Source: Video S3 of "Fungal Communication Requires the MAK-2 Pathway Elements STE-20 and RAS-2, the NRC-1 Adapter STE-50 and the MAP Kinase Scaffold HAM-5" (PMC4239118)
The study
Germinating spores of N. crassa can signal to genetically identical neighbours, grow towards them and fuse. The authors look for proteins that work with the MAP kinase MAK-2 in this process, using affinity purification with mass spectrometry, interaction tests, mutants and live imaging of tagged proteins.

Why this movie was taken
To follow two tagged proteins in the same living cells. MAK-2-GFP (green) reports the MAP kinase; HAM-5-mCherry (red) reports HAM-5, a protein first found in a screen for mutants that fail to fuse. A single view shows two neighbouring germlings, one at upper left and one at lower right. Spinning disc confocal, 63x water objective. The first frame shows green only; the last shows both colours. The printed clock runs from 0 to about 24 min 41 s over 141 frames, with separate times printed for the two channels. The methods give a 20 s capture interval. No scale bar is visible in the first and last frames.

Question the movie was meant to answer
Where in the two germlings are MAK-2 and HAM-5 found, how do their distributions compare, and do they change over time?

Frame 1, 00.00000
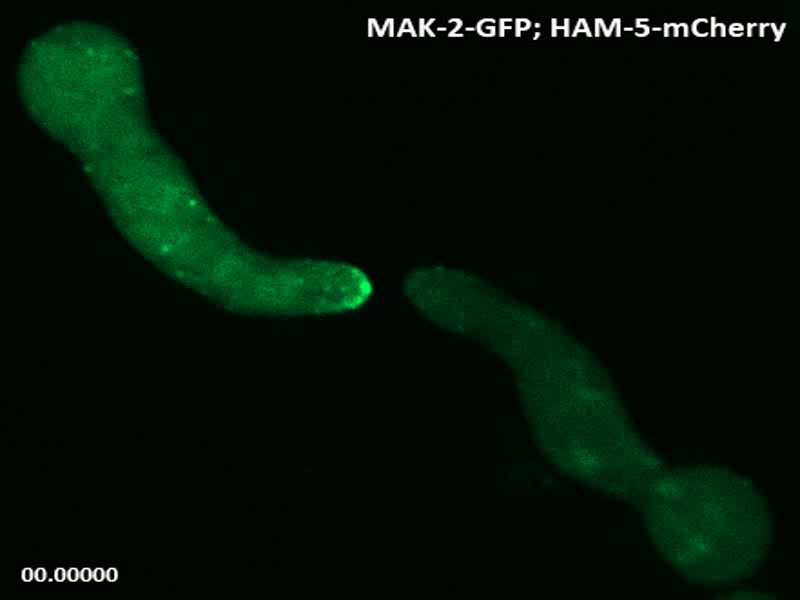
Two genetically identical germlings, each a round spore with a single germ tube, are homing toward each other before fusion: their tubes curve so that the tips face across a narrow gap. From other work, each cell is thought to sense a diffusible, still unidentified attractant and steer its growth toward the source. This needs a MAP kinase cascade, NRC-1 to MEK-2 to MAK-2. In earlier studies, MAK-2 and another protein, SO, occupied the two facing tips in alternation, swapping every few minutes, as if the cells took turns sending and receiving. The movie asks whether HAM-5, needed for fusion, shares MAK-2's places and timing.

At this moment the pair is asymmetric. The upper-left germling has concentrated MAK-2 in a cap of bright puncta at the tip facing its partner, with a few more puncta along the tube and spore, over a cytoplasmic pool. The partner's facing tip has no such cap; its MAK-2 is diffuse, with faint patches that are probably nuclei. The partner is dimmer overall, perhaps from expression or focus, but its tip is not enriched even relative to its own cytoplasm. This fits opposite signalling phases, though one frame cannot show alternation. HAM-5 is not yet shown.

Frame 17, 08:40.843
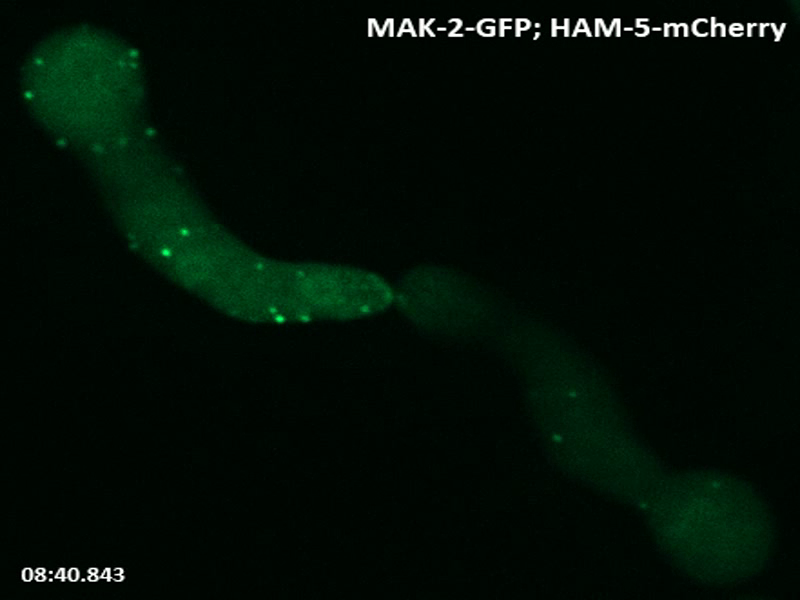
The two germlings have now traded MAK-2 states, and the first has begun a second turn, so the opening asymmetry was a phase difference. The upper-left cell held its tip cap until about 1:40, with most puncta along its tube and spore at 0:40-1:20; cap and puncta then dispersed together, leaving its MAK-2 diffuse by 4:20. The partner formed a weaker tip cap by 4:00 and added puncta along its tube from 5:00 while that cap persisted, to about 6:40. By 8:40 it keeps only a few, and puncta have filled the upper-left cell again from 7:40, ahead of a still weakly enriched tip. One cell's puncta thus recur after about 7 to 8 min, close to the roughly 8 min cycle reported for this pathway (PMC4238974).

Such rapid, reversible changes probably reflect MAK-2 joining and leaving multiprotein complexes, rather than synthesis and degradation. The partner's presumed nuclear patches and cytoplasmic signal also fade, but that end of the pair slips out of focus over these minutes, so redistribution cannot be read from it.

Meanwhile the tips have grown together, the gap closing at about 6:40. No fusion is evident: the cells' cytoplasmic MAK-2 levels still differ sharply.

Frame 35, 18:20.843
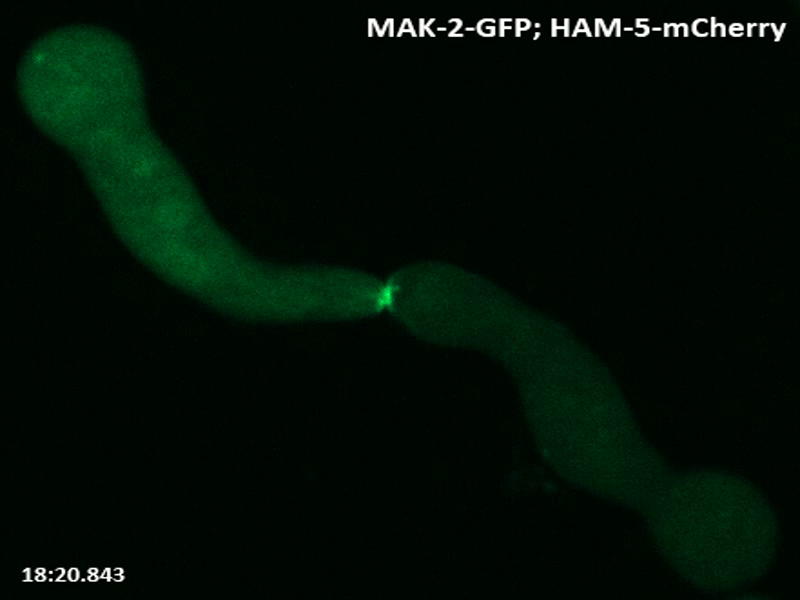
The germlings keep taking turns after their tips meet, so contact does not end the MAK-2 alternation. The upper-left cell, its puncta already formed, builds a strong tip crescent that peaks near 9:40 and breaks up from 10:20. It is diffuse at 12:00-13:20 while the partner shows puncta along its tube and signal on its side of the contact. By 15:00 the upper-left cell has puncta again and a bright plate against the partner, which loses its puncta by 16:40. At 18:20 the plate has given way to irregular clusters at the junction, perhaps including the partner's next recruitment. The upper-left cell's successive peaks are about 6 to 7 min apart, and its puncta again rise ahead of or with the tip, as if complexes assemble throughout the cell before the tip is fully loaded.

Rounded patches, probably nuclei, stand out in the upper-left tube alongside puncta at 15:00-16:40, weakening the idea of a simple nucleus-to-puncta exchange.

The stronger plate probably reflects signalling focused on the contact, where wall remodelling must precede fusion. Unequal cytoplasmic MAK-2, with a step at the junction, still argues against cytoplasmic mixing. HAM-5 is not yet shown.

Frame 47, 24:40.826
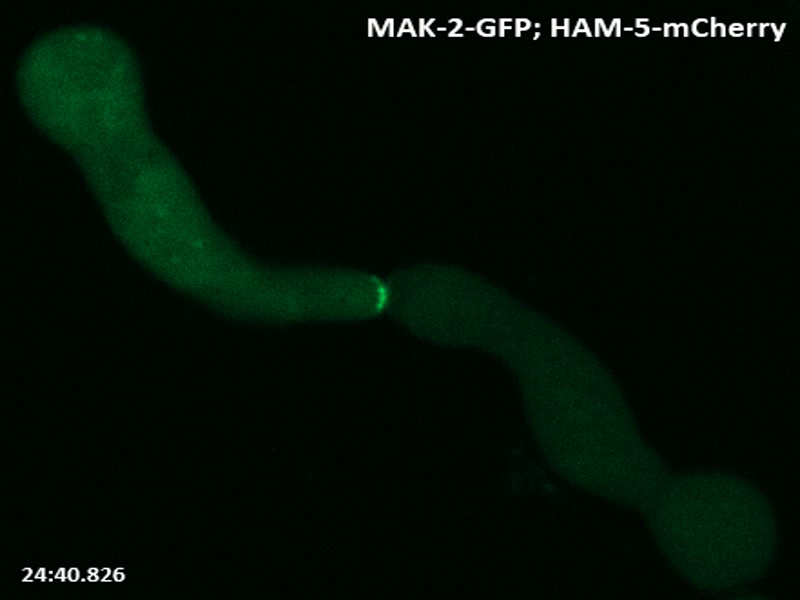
The pair completes another exchange of MAK-2, now locked in contact. The irregular junction clusters at 18:20 were probably the start of the partner's turn: by 19:20-20:20 the partner gains puncta along its tube and spore, the contact plate brightens, and the upper-left cell stays diffuse. The handover is gradual. Both cells hold puncta from 21:20 to about 23:00, then the partner's fade by 23:40, while the upper-left cell's are at their most numerous and the plate's edges curve back along that cell's own tip. By 24:40 its puncta have nearly gone and the plate has thinned to a beaded arc, which suggests its turn is ending.

Puncta therefore arise in the cell whose tip is recruiting MAK-2, as expected if complexes assemble cell-wide. In this turn they disperse before the tip clears, but in the partner's first turn a few outlasted its cap, so the order of disassembly varies. The upper-left cell's puncta again recur after about 7 min, and its presumed nuclear patches again stand out with them.

Unequal cytoplasmic MAK-2 shows no sign of mixing. HAM-5 remains unseen.

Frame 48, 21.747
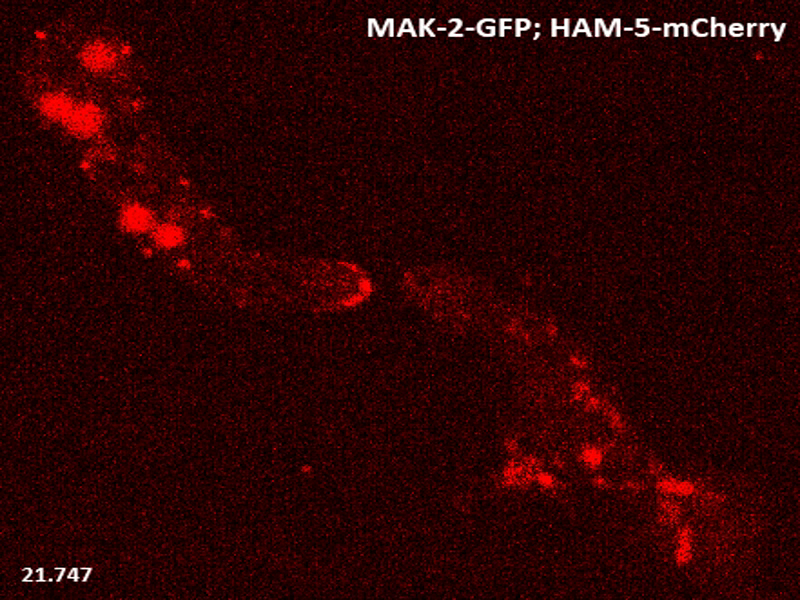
The clock has restarted, so this is the same pair about 22 s into the recording, before contact, now seen through HAM-5. The reopened gap is not a retreat.

HAM-5 lines the inner face of the upper-left germling's tip as a crescent, strongest at the apex facing the partner and tapering back along the flanks. The partner's facing tip has only weak, diffuse signal. MAK-2 showed this same asymmetry at time zero, so both proteins occupy the same tip in the same phase. That fits HAM-5 belonging to the MAK-2 complex, perhaps holding the kinase at the membrane, but co-localisation at one moment proves neither binding nor shared oscillation.

The large, intense bodies in both cells' spores and tubes have no clear MAK-2 counterpart. They are probably vacuoles, where acid-resistant mCherry often persists after its fusion protein is degraded, or autofluorescence. Some smaller puncta could be HAM-5 complexes; whether they come and go with MAK-2's will be the better test.

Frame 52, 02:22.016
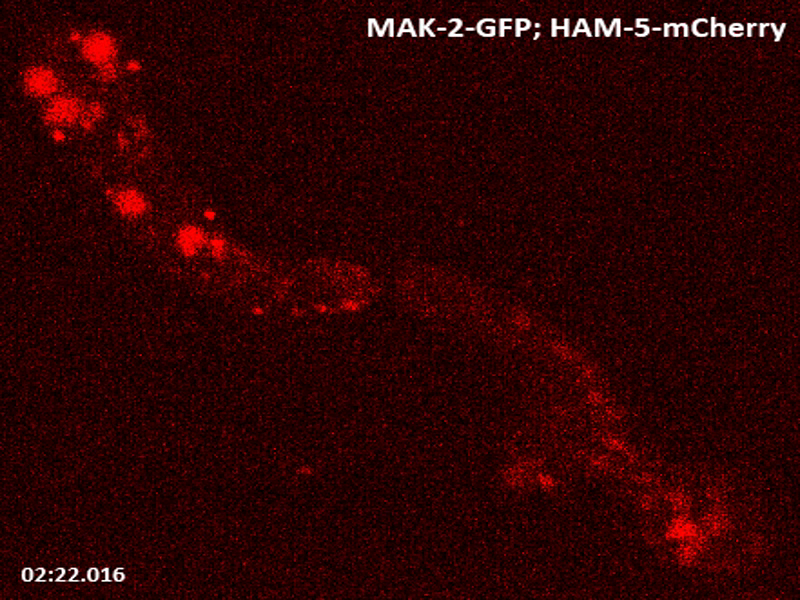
The upper-left germling is releasing HAM-5 from its tip, on much the same schedule as MAK-2, whose cap there also broke up over the first 3 min. The crescent becomes patchier but still wraps the apex at 1:42. By 2:22 the apex is nearly clear, leaving a cytoplasmic haze that has begun to brighten and a row of puncta along one flank. Small puncta become more distinct along the tube around 1:22-1:42, then several are lost, as MAK-2's puncta were.

Shared place and timing strengthen the case that both proteins belong to one complex that assembles and disassembles, though binding is not shown. Bleaching alone cannot explain the loss, because the large bodies in the same cell stay bright while its haze rises. The bodies drift and change shape while the tip signal disperses, so they are a separate pool, still probably vacuolar.

The partner's tip has not yet gained HAM-5. Its tube bodies fade into a dim, streaky signal, probably by leaving focus, since a motionless cluster just outside that tube dims at the same time. Recruitment there next would show that HAM-5 alternates too.

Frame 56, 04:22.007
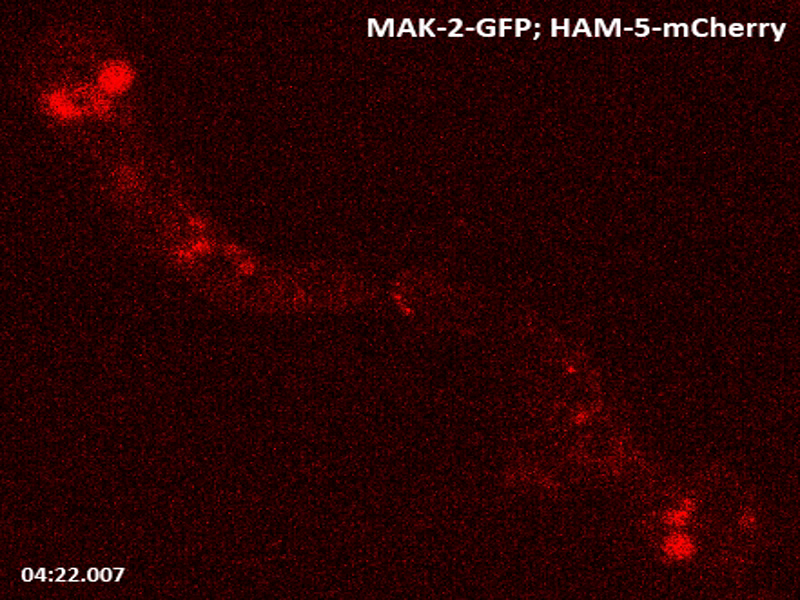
HAM-5 now changes sides: the upper-left germling finishes releasing it and the partner begins recruiting it to its own facing tip. The last flank puncta near the upper-left tip thin out between 3:02 and 4:02, leaving an even cytoplasmic haze. The partner's apex is still unenriched at 3:22, but by 4:02 it carries a short, thin arc of HAM-5 that is sharper at 4:22. MAK-2 made the same exchange by 4:20, including the weaker cap in the partner, so HAM-5 alternates in phase with the kinase, at least through this first handover. That favours their being recruited together, though it does not show which one brings the other.

The overlap at the tips is brief at most, as expected if the cells avoid signalling simultaneously. Two small spots in the partner's tube could be HAM-5 complexes or small vacuoles. The large bodies keep reshaping and regrouping without following this switch, which supports a separate, probably vacuolar pool.

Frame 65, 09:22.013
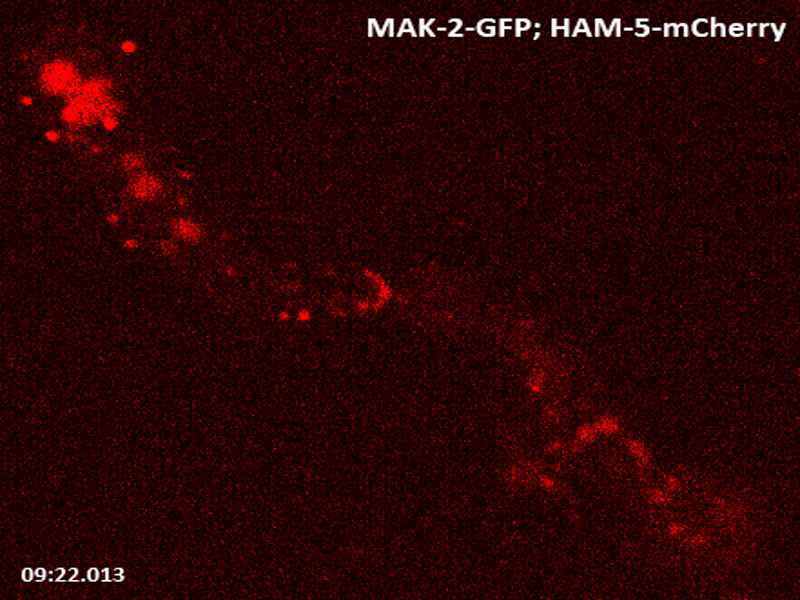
HAM-5 completes the partner's turn and returns to the upper-left germling, so it alternates in step with MAK-2 through a full exchange. The partner's tip arc persists to about 6:02 as puncta multiply along its tube and spore, while the upper-left cell has only cytoplasmic haze around its large bodies. The two tube spots at 4:22 were thus probably early HAM-5 complexes.

By 7:02 the partner's tip has faded, but its puncta linger beyond 7:42, as MAK-2's did. The upper-left tip begins collecting faint clusters at 7:42; puncta fill its tube and spore by 8:22, and a sharp crescent forms by 9:22, about 9 min after the first was seen.

Between 5:42 and 9:22 haze in the upper-left tube falls to about a third, and it stays low when a focus correction sharpens the view after 8:42, so the loss is real. Haze in the partner's tube more than doubles between 7:02 and 7:42, before that correction. HAM-5 is therefore probably drawn from a reusable cytoplasmic pool in each cell. Other work supports a scaffold role: MAK-2 forms no puncta without HAM-5 (PMC4238974).

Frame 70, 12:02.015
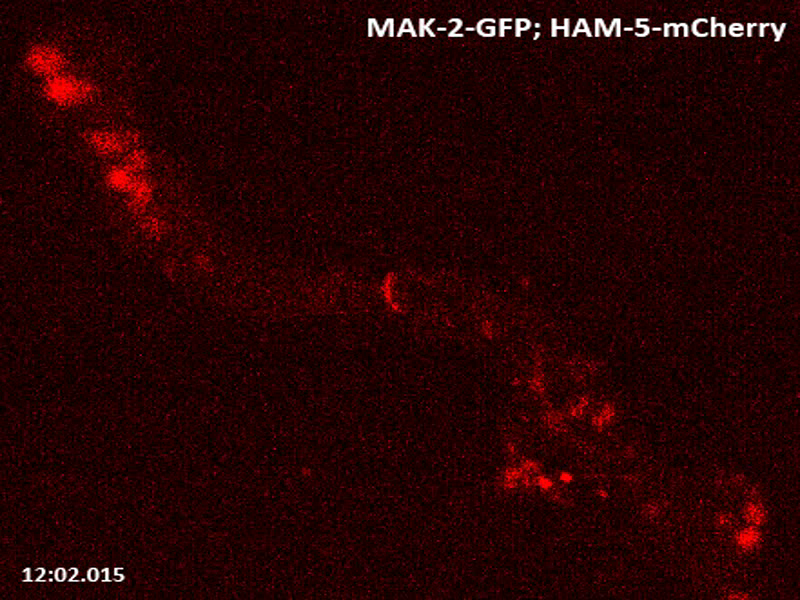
HAM-5 crosses the junction again: the upper-left germling disassembles its second crescent and the partner builds its own on the opposite side of the contact. The upper-left crescent, bulging toward the partner, is intact at 9:42, is breaking up at 10:22 and has collapsed to clusters by 11:02. That cell's puncta are largely gone by 11:22, and haze refills its tube by 12:02, supporting a reusable pool. The partner's tube is full of HAM-5 bodies throughout, but at 10:22 these lack MAK-2 and are probably vacuolar; puncta of the kind that carry MAK-2 appear there from about 11:22. By 12:02 a sharp arc bulges the other way, marking the partner's own tip. Ownership of the junction clusters at 11:02-11:22 is uncertain.

MAK-2 was likewise diffuse in the upper-left cell and on the partner's side at 12:00, so the two proteins keep step after contact. The partner's arcs appear about 8 min apart, near the upper-left cell's 9 min.

At 12:02 the haze is stronger on the upper-left side of the arc than behind it, arguing against cytoplasmic mixing. The large bodies regroup independently, and one in the partner's spore briefly looks ring-like, as a vacuole might.

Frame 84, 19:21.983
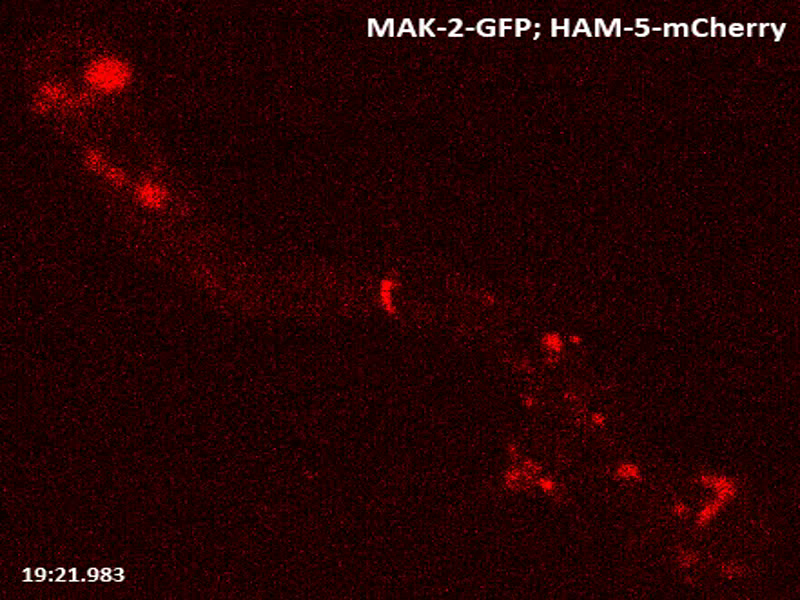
HAM-5 passes through another full exchange across the closed contact: it returns to the upper-left germling, then goes back to the partner. The partner's arc persists at 13:02. By 14:42 the junction signal has thickened, perhaps with both cells contributing, as the upper-left cell starts to form puncta. At 15:42 that cell has distinct puncta along its tube and a bright plate at the contact, while haze returns to the partner's tube. The plate is compact at 16:42 and irregular by 18:22, when the upper-left puncta are gone and haze refills that tube. By 19:22 an arc bulging toward the upper-left cell marks the partner's next turn.

MAK-2 showed the same plate at 15:00 and junction clusters at 18:20, so the pairing holds over repeated turns, as expected if HAM-5 and MAK-2 assemble together. The partner's arcs still recur about 7 to 8 min apart, but the upper-left cell's return came sooner than its earlier 9 min.

Haze still stops at the arc, so there is no sign of fusion. The large bodies keep regrouping independently of the exchange.

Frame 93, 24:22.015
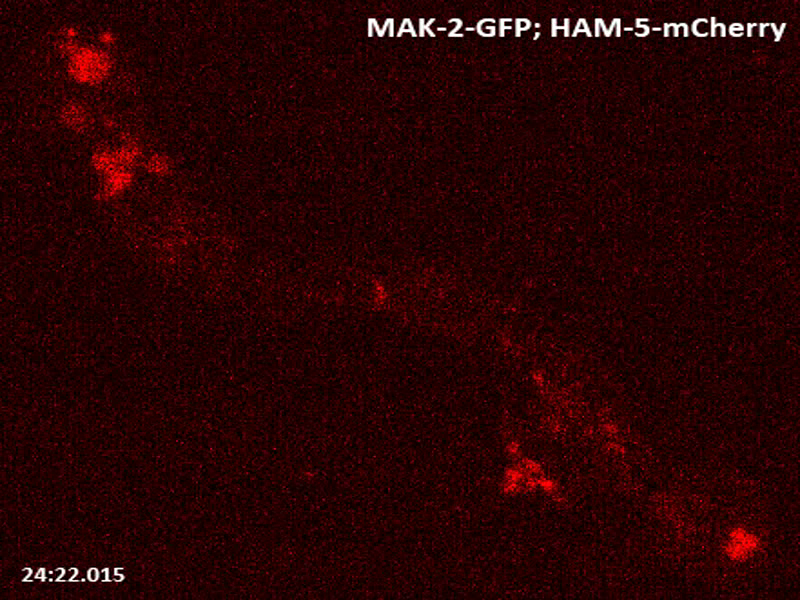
HAM-5 makes one more handover, from the partner back to the upper-left germling, and then largely leaves the junction. The partner's arc holds to about 20:02. By 21:02 it has thickened as small puncta begin to form in the upper-left tube, so both cells may be contributing during the switch. The junction signal straightens into a plate by 22:02, the upper-left puncta are sharpest at 22:42, and the plate frays by 23:02. At 24:22 only a small remnant is left and the tube puncta are gone.

MAK-2 peaked in the same cell at 22:40-23:40, about 7 min after its previous turn, so the two proteins stay in step to the end. At 24:40, however, MAK-2 still formed a beaded arc. HAM-5 may leave slightly earlier, or its weaker, partly bleached signal may simply fall below detection.

The cytoplasmic haze has shifted to the partner's tube, again as expected if free HAM-5 is drawn into complexes and then released. Without a sharp arc, this channel alone cannot exclude mixing, but MAK-2's inequality argues against fusion.

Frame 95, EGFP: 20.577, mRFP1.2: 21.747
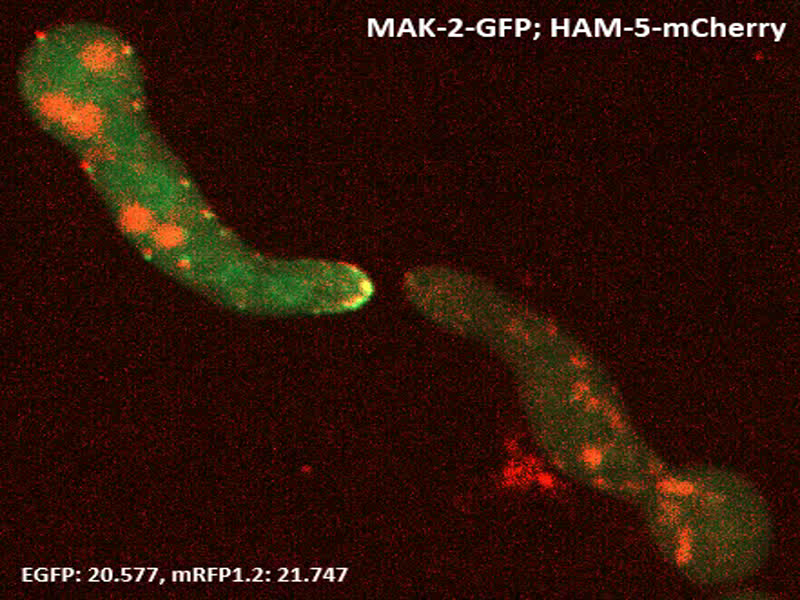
The replay returns to about 21 s, before contact, and overlays both proteins: the upper-left germling has assembled MAK-2 and HAM-5 together at its facing tip. Their signals overlap most strongly at the apex. Many small peripheral puncta along its tube and spore also carry both, supporting shared complexes away from the tip, though overlap at this resolution does not prove binding. The slight, similarly directed offset in several puncta is probably channel misalignment or movement during the 1.2 s between exposures.

The overlap is selective. The large HAM-5-mCherry bodies lack matching MAK-2 enrichment, as expected of a vacuolar pool, while the rounded MAK-2 patches, probably nuclei, show no matching HAM-5.

The partner's tip gathers neither protein. Its cytoplasm has relatively more HAM-5 signal than the upper-left cell's, consistent with unassembled HAM-5, though expression could differ.

The stationary cluster beside the partner's tube lies outside its outline, so it is not a vacuolar body of that cell.

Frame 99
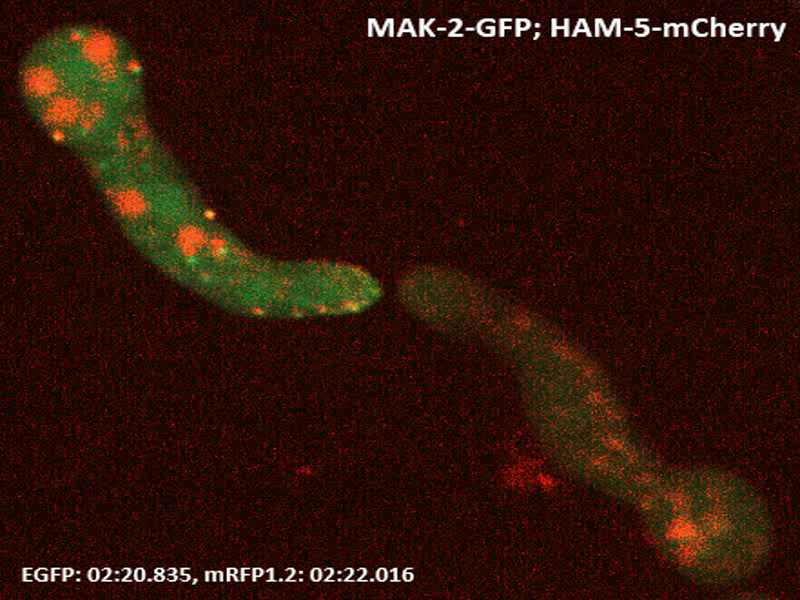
The upper-left germling takes its tip complex apart as a unit: MAK-2 and HAM-5 are both still at the apex at 1:20, break up together by about 2:00, and have largely left it by 2:20. The remnants on the lower flank carry both signals, so neither protein clearly leaves first at this time resolution.

Away from the tip, shared puncta are brightest along the tube at about 1:20, then become fewer, while a few persist at the periphery. The tube assemblies may therefore peak as the cap begins to fail. The small offset keeps the same direction in peripheral puncta, favouring channel misalignment. A larger red-green separation inside the tube at 2:00 could be a complex moving between exposures or two distinct structures.

Both tips keep growing and roughly halve the gap, although the partner has recruited neither protein and the upper-left cap is dissolving. Extension therefore does not need a visible cap at every moment; the complex more likely serves signalling or steering.

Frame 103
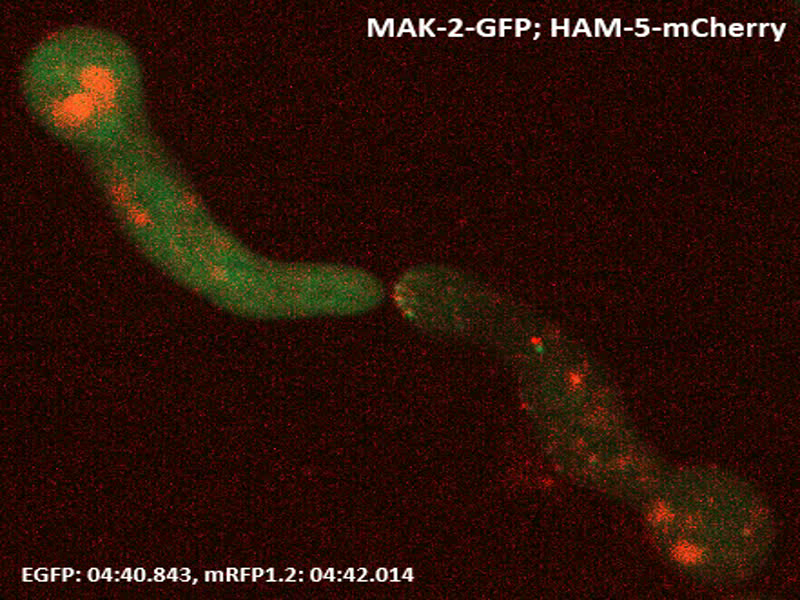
The pair hands over the complex, and MAK-2 and HAM-5 change sides together. The upper-left germling's last shared puncta thin out along its periphery; one remains on the lower flank at 4:00, and by 4:40 both proteins are spread through its cytoplasm. The partner's apex is still bare at 3:20, but by 4:00 it carries a short arc of both proteins, which persists at 4:40 facing the other tip. Recruitment there thus begins as the other cell finishes releasing, with little overlap.

By 4:40 the partner also has small puncta along its tube. The haze around them looks thinner, but the motionless cluster beside that tube dims too, so loss of focus contributes and this moment alone does not show depletion of the partner's pool. With the gap still open, nothing suggests transfer between cells. One tube pair shows HAM-5 and MAK-2 side by side, probably a complex moving between exposures, though two separate structures are possible.

The large HAM-5-mCherry bodies merge and regroup without MAK-2, again as a separate, probably vacuolar pool would.

